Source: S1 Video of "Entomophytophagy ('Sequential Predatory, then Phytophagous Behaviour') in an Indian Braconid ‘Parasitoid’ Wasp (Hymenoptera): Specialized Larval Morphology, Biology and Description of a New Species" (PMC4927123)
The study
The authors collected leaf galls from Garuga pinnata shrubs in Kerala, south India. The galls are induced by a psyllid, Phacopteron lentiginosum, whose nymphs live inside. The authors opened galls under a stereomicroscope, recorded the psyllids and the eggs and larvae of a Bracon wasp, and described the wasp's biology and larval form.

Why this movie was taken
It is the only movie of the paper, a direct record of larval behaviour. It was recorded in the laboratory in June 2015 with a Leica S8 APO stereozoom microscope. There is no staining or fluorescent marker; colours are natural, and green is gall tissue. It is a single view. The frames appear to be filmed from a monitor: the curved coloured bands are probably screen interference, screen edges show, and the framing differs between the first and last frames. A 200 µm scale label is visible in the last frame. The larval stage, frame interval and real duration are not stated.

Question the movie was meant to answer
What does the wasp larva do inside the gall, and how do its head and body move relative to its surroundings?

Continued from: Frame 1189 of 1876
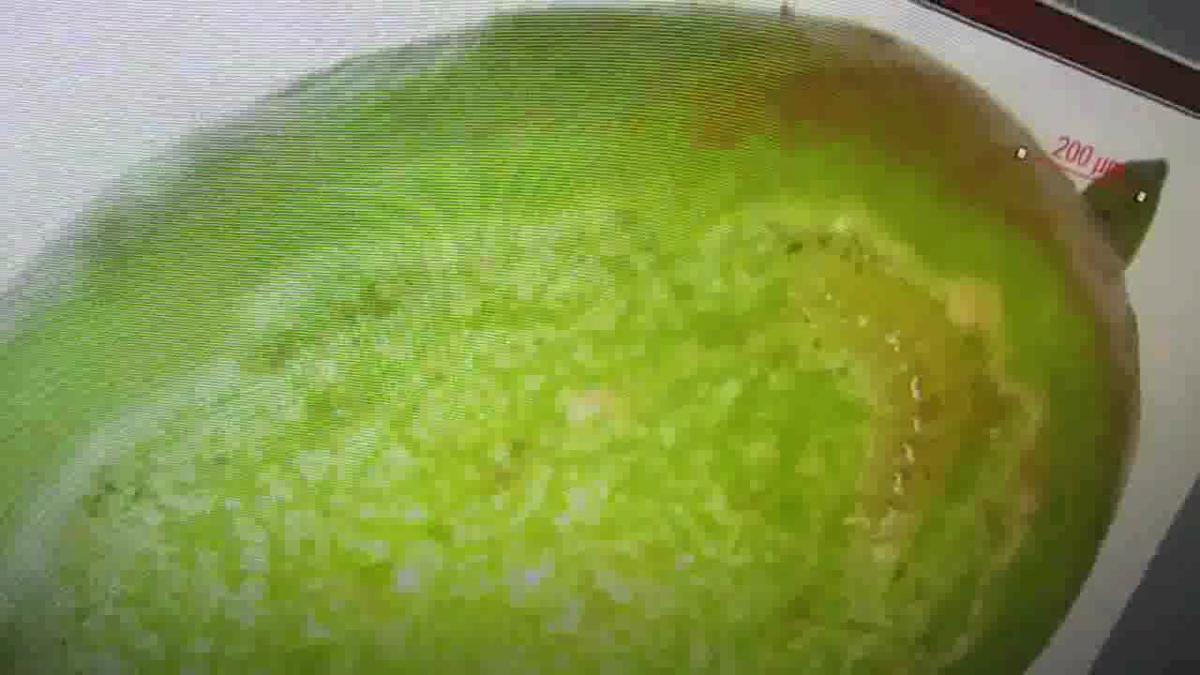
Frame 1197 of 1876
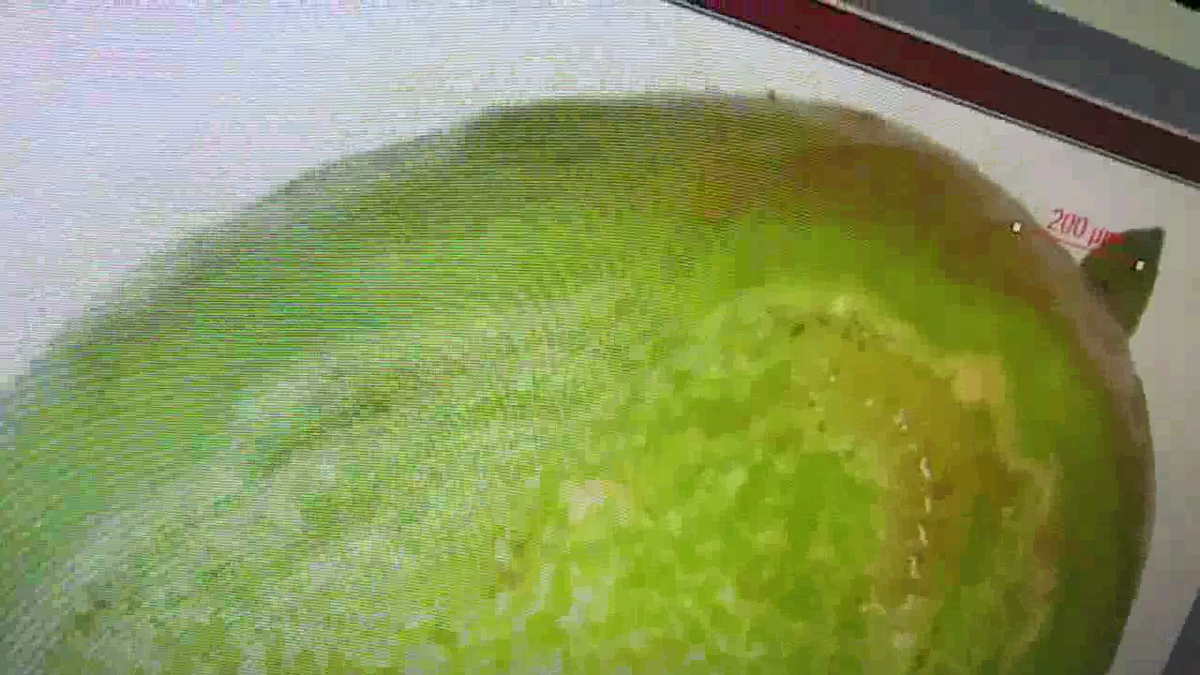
The larva holds its pose, with its presumed head over the edge of the dark-speckled lining, its trunk arched and its rear still on the wall. The whole gall shifts with the camera, but relative to the pale lump and the specks the body does not measurably move, and the fleck row keeps its spacing and curve.

No pull-up has followed the head swing, so this is a brief pause within the steering phase, not a new step. Sustained, unequal muscle tone against pressurised body fluid probably keeps the trunk bent, perhaps helped by contact with the chamber wall. The head could be tasting the lining, but mandibles are too small to resolve here and so few frames cannot separate feeding from rest. The specks and lump show no clear loss.

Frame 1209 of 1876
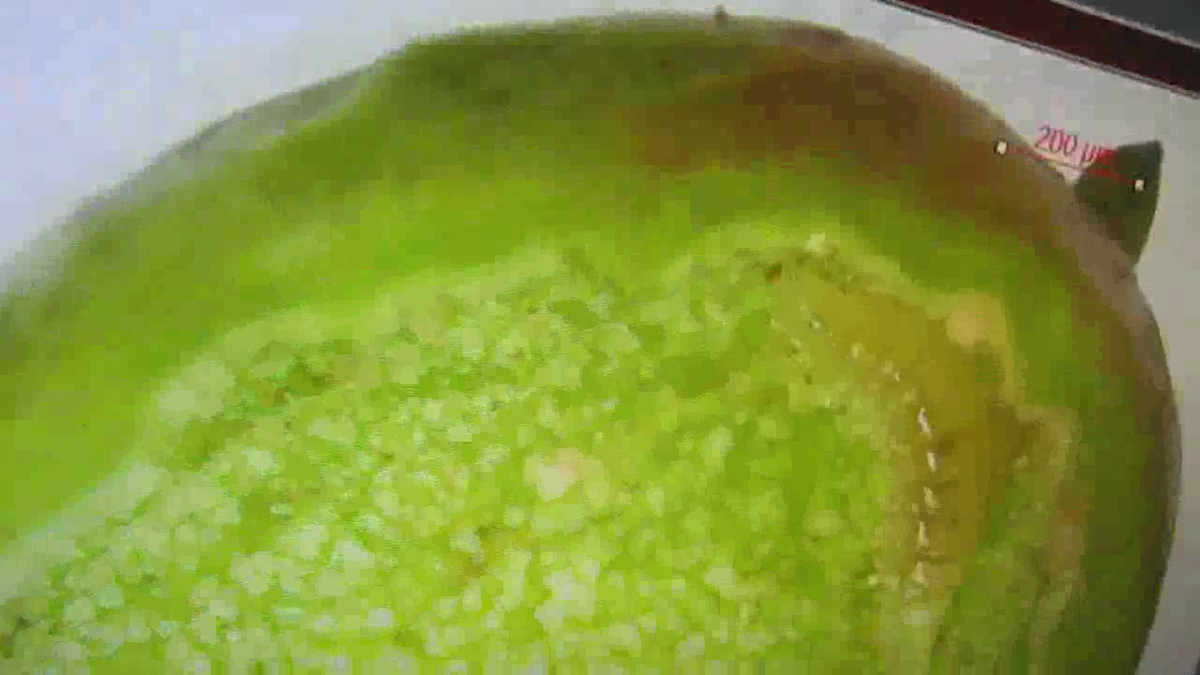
The larva stays paused, its trunk arched along the chamber margin and its presumed head at the speckled lining. Once the roughly 10% enlargement and slight tilt of the view are allowed for, its flecks and outline keep their places relative to the pale lump and the specks. It shows no head stroke, shortening or rear pull-up, so the steering phase is still not completed as a step. Steady muscle tone against body-fluid pressure, perhaps with support from the wall, would be enough to hold this curve.

The fleck row stays regularly spaced, with short marks branching to one side of several flecks, which continues to fit wet segmental folds.

As screen interference fades, the lining appears as plump, rounded, pale-green cells across much of the exposed surface. They look intact, with no obvious grazed track behind the larva, which gives no support to wall-feeding. Fine mouthpart work under the head would still be hidden.

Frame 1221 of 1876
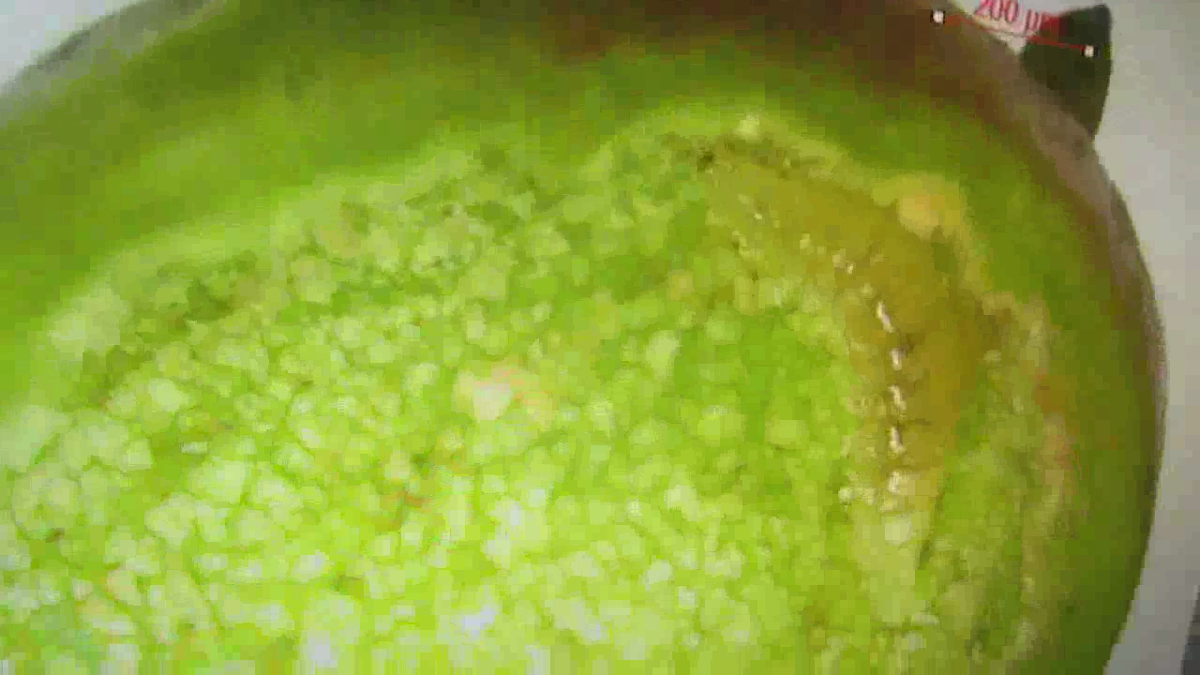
The larva remains paused, its trunk arched along the chamber margin and its presumed head beside the dark-speckled lining. Once the enlarging, tilting view is allowed for, its head, mid-body and flecks show no clear displacement relative to the pale lump and specks, and the rear has not drawn up. The larva still has not turned its earlier head swing into a step, so its locomotion is episodic, with holding periods between moves.

The flecks keep their order and near-even spacing. If they are glints from wet segmental folds, even a small wave of contraction should make them jump or merge, so peristalsis is probably quiet while steady muscle tone and body-fluid pressure hold the curve. A few more flecks show toward the head, probably through clearer focus.

The specks, lump and plump lining cells look intact. Resting or tasting remains possible, and mouthpart movement too fine to resolve cannot be excluded.

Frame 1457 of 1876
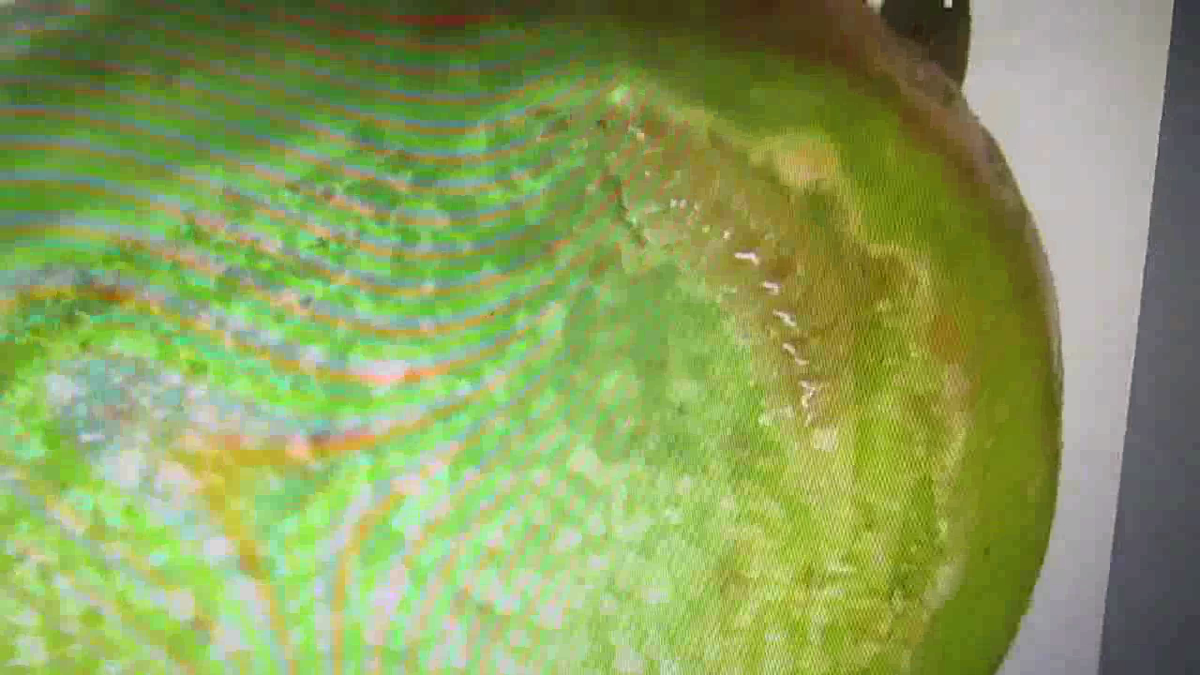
The larva ends its pause with a small peristaltic step in place. Its front first narrows, then presses out against the chamber margin as the trunk behind it unbends. A wave of contraction then runs from rear to head over about 40 frames, beginning near frame 1305: the pale tail swings roughly 60 µm toward the margin and draws in, and the flecks jump forward one after another, each by about 40 µm. That is nearly one fleck spacing, so the row looks almost unmoved before and after. The head gains little ground because the closed end of the chamber blocks it; the front segments probably take up the push.

A rear-to-front wave is how legless larvae commonly crawl: each segment shortens, lifts forward and is set down while its neighbours hold. The flecks change between dots, short hooks and zigzags as the wave passes, with dark spots beside some of them. Wet segmental folds puckering and smoothing explain this better than fixed fat-body lobes, though focus also varies.

A dark, broken line beside the front's inner flank is a mark in the lining that was there before the head arrived and is now uncovered. Working the front at one place permits tasting or feeding, but no bite, prey or tissue loss is visible.

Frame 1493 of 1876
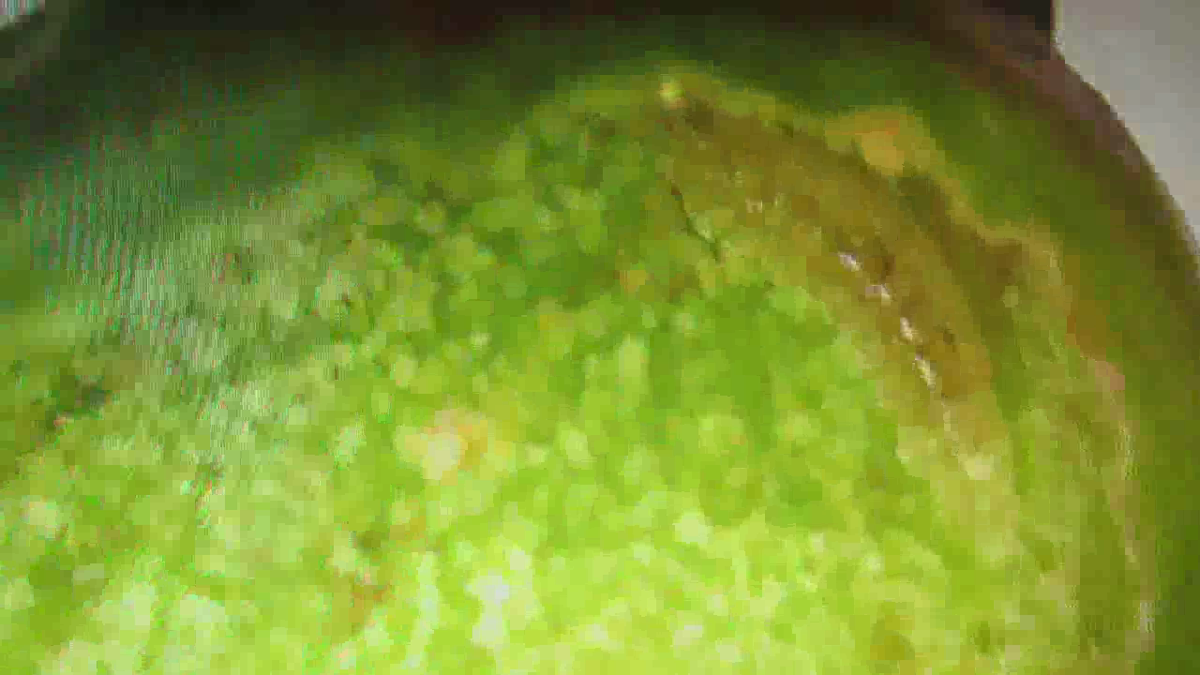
The larva settles into its straightened posture and pauses, its presumed head still at the speckled lining and its rear not drawn up further. Measured against the pale lump and the brownish recess, the front, the fleck row and the rear keep their places, with no sign of another contraction wave. Low, balanced muscle tone against body-fluid pressure is probably enough to hold this gentler curve between steps.

The flecks keep their order but change from hooks and zigzags to shorter dashes. With the trunk still, changing focus and image quality are enough to account for that, so the change alone does not show contraction.

The dark line by the front's inner flank stays fixed to the lining, as a mark in the wall should, and the plump cells beside it look intact. Resting or tasting remains possible, but no feeding is visible.

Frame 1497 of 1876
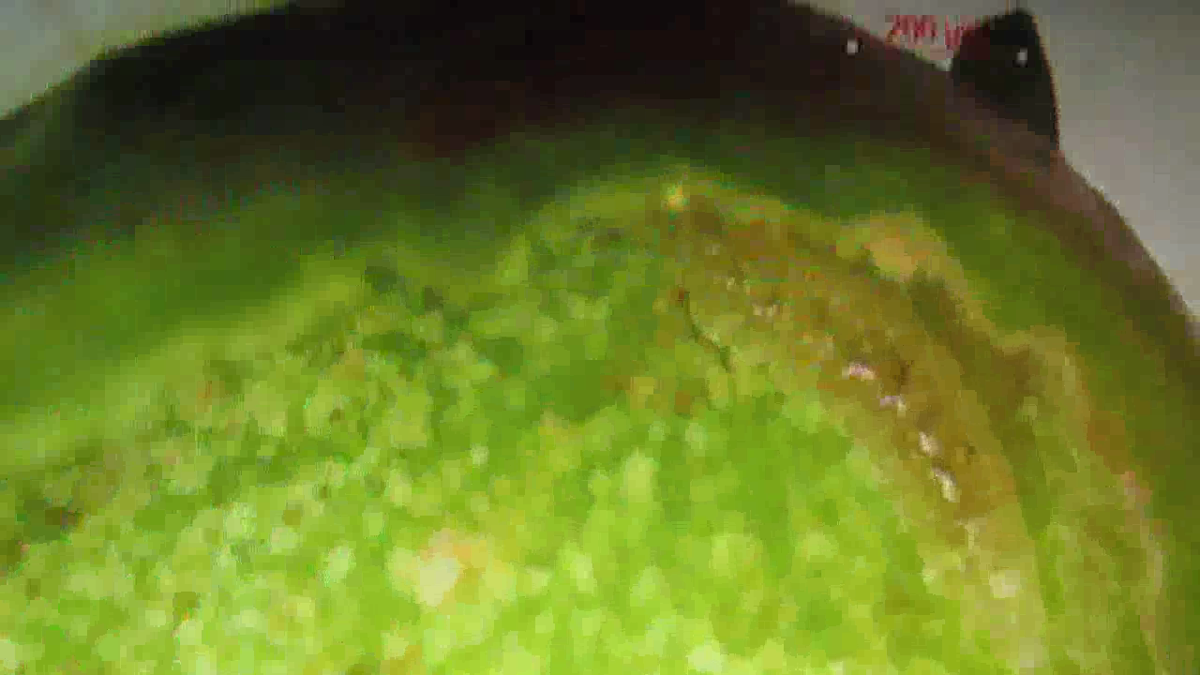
The larva stays paused, its presumed head at the speckled lining and its trunk in the gentle curve it settled into. The whole gall slides and enlarges slightly in the view, but the larva's fleck row and outline shift with the lump, the recess and the pale point in the chamber margin where its head lies. It shows no head stroke, shortening or rear pull-up, and over four frames that says only that any movement is slower or finer than this view can resolve. Low muscle tone against body-fluid pressure is probably still enough to hold the pose.

The shift brings back the gall's outer flank: beyond the larva's head, green wall grades into a dark rind, so the larva lies against a closed, thick-walled end with no visible exit. That enclosure could help explain why its advance stopped here, though resting or tasting fits equally well. The lump and lining cells look intact.

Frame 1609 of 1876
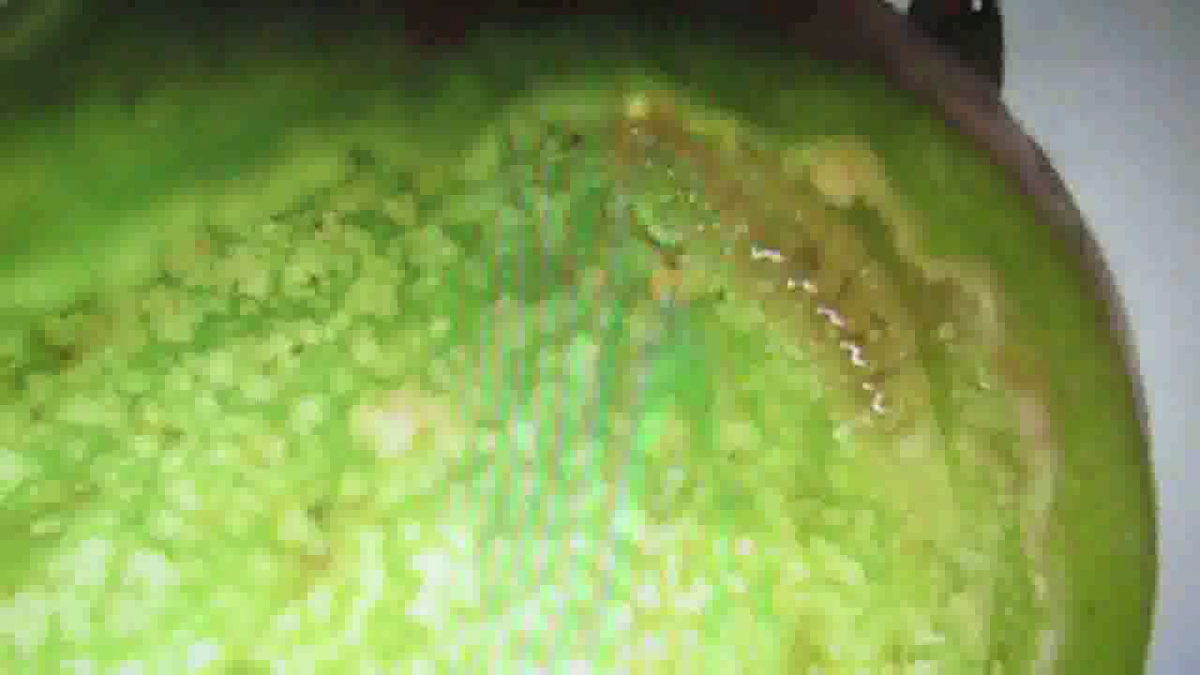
The larva still lies at the closed end of the chamber, but it is not at rest: a second rear-to-head contraction wave passes along it over about 40 frames, beginning near frame 1513. The rear draws up by roughly 50 µm, and the flecks move forward in turn by about 40 µm each, so each comes to lie close to where the one ahead of it had been. As the wave begins, the front spreads over the dark line in the lining; by its end the line is uncovered again. The larva is therefore crawling against an obstacle, its front held by the wall while the trunk is pushed up behind.

The marks break into small dots during the wave and then form hooks and zigzags that persist. Shortened segments would pucker the wet cuticle this way, though focus and lighting could contribute. After the wave the trunk holds its place relative to the pale lump and recess.

Pushing into the chamber's end could be a search for a way on, bracing for mouthpart work, or an escape attempt. Screen interference hides the head's edge late in the interval. The lump and nearby cells look intact, so feeding remains unproven.

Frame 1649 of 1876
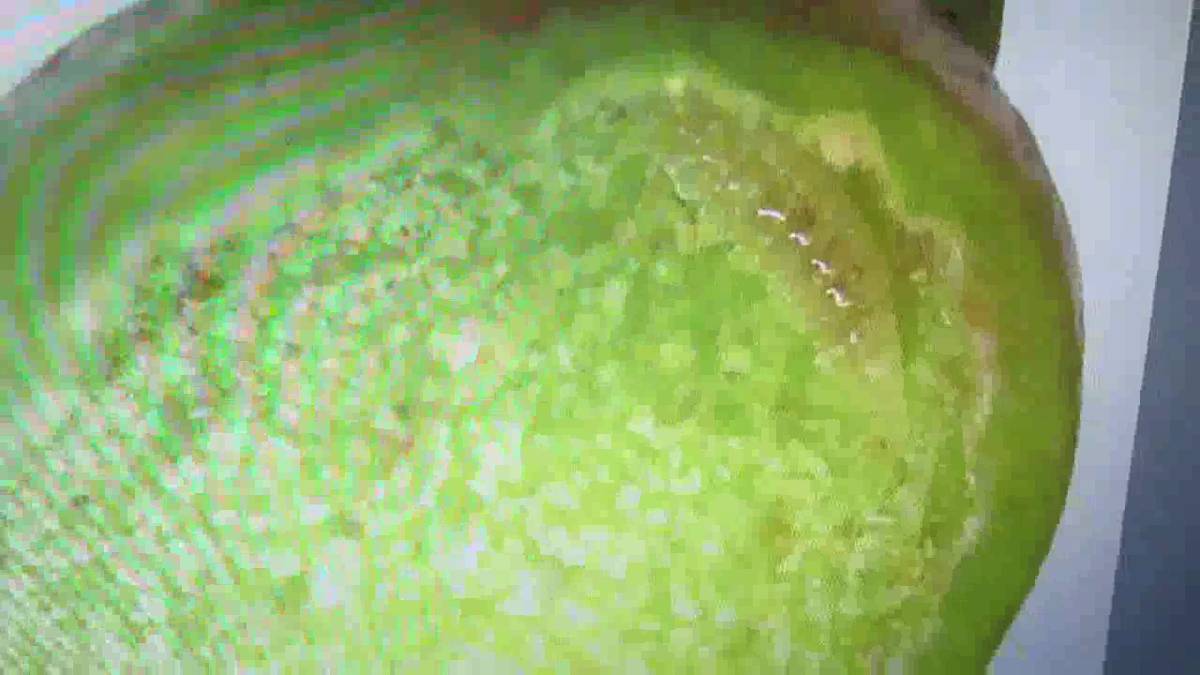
The larva pauses again, its presumed head at the speckled lining and its trunk in the same gentle curve. Its fleck row, front and rear keep their places relative to the pale lump and recess once rotation and reduction of the view are allowed for. No contraction wave passes, so the larva rests, at least outwardly, between peristaltic steps.

The shifting view comes from filming the monitor, so it cannot make wet cuticle glint differently; larval movement, focus or image quality would have to do that. The flecks stay hooked for most of the interval, suggesting stable segmental folds under steady muscle tone and body-fluid pressure. Their slight smoothing at the end could be blur.

As interference clears from the front, the brownish trunk appears continuous there. The lump and lining look intact; resting or concealed mouthpart work both remain possible.

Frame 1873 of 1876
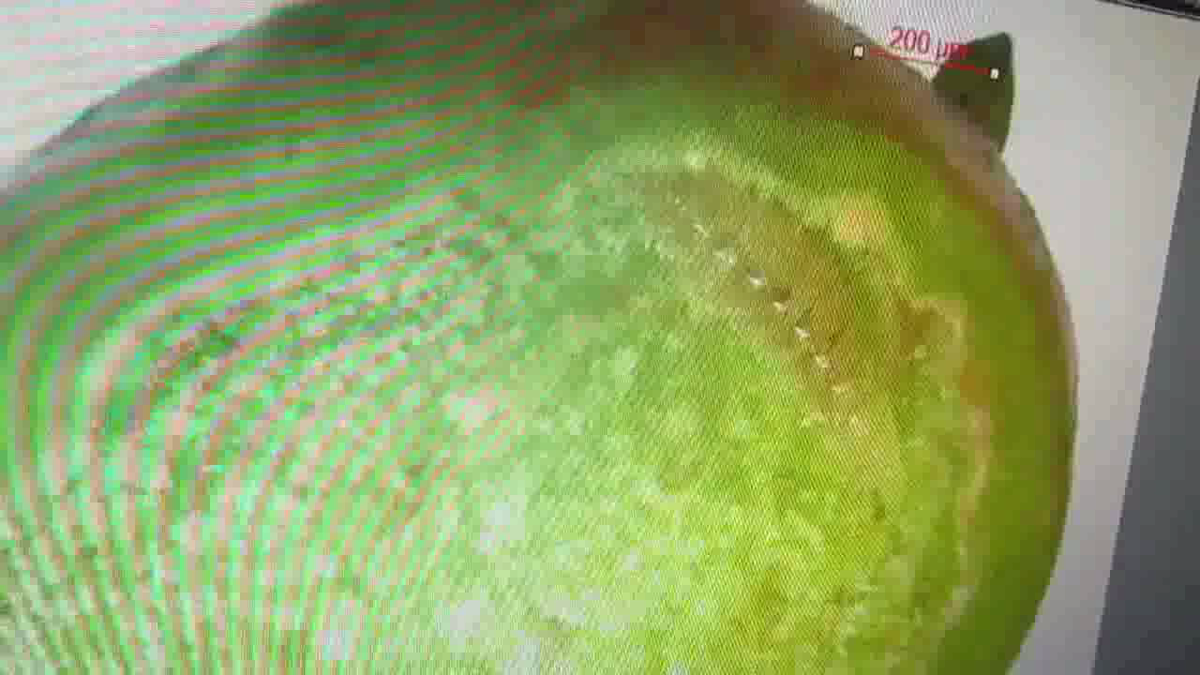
The larva takes one more peristaltic step and then holds still to the end of the movie at the closed end of the chamber. The wave starts at the rear near frame 1669 and reaches the front over about 45 frames, each fleck jumping forward by roughly 35 µm as it passes. The front spreads over the dark line in the lining and stays there, so the head end now covers a little more of the speckled area. The rear stays close to its place, which suggests that shortening and swelling of the front absorb the push. From about frame 1715 to the end, the trunk keeps its place relative to the pale lump and recess.

With the wave, the joined hooks and zigzags give way to some eight discrete marks, roughly 45–50 µm apart, extending toward the head. The way they move in sequence strongly favours one mark per segment, though focus and interference also alter their shape.

The lump and recess look browner, but the background warms too, so this is no evidence of wounding or feeding.

Overall, the larva alternates bending, reaching and rear pull-up with holds, and even at the blocked end it sends waves forward every 160–200 frames or so. The movie supports active exploration of the chamber; prey, mandible strokes and tissue loss remain unseen, leaving its diet unresolved.

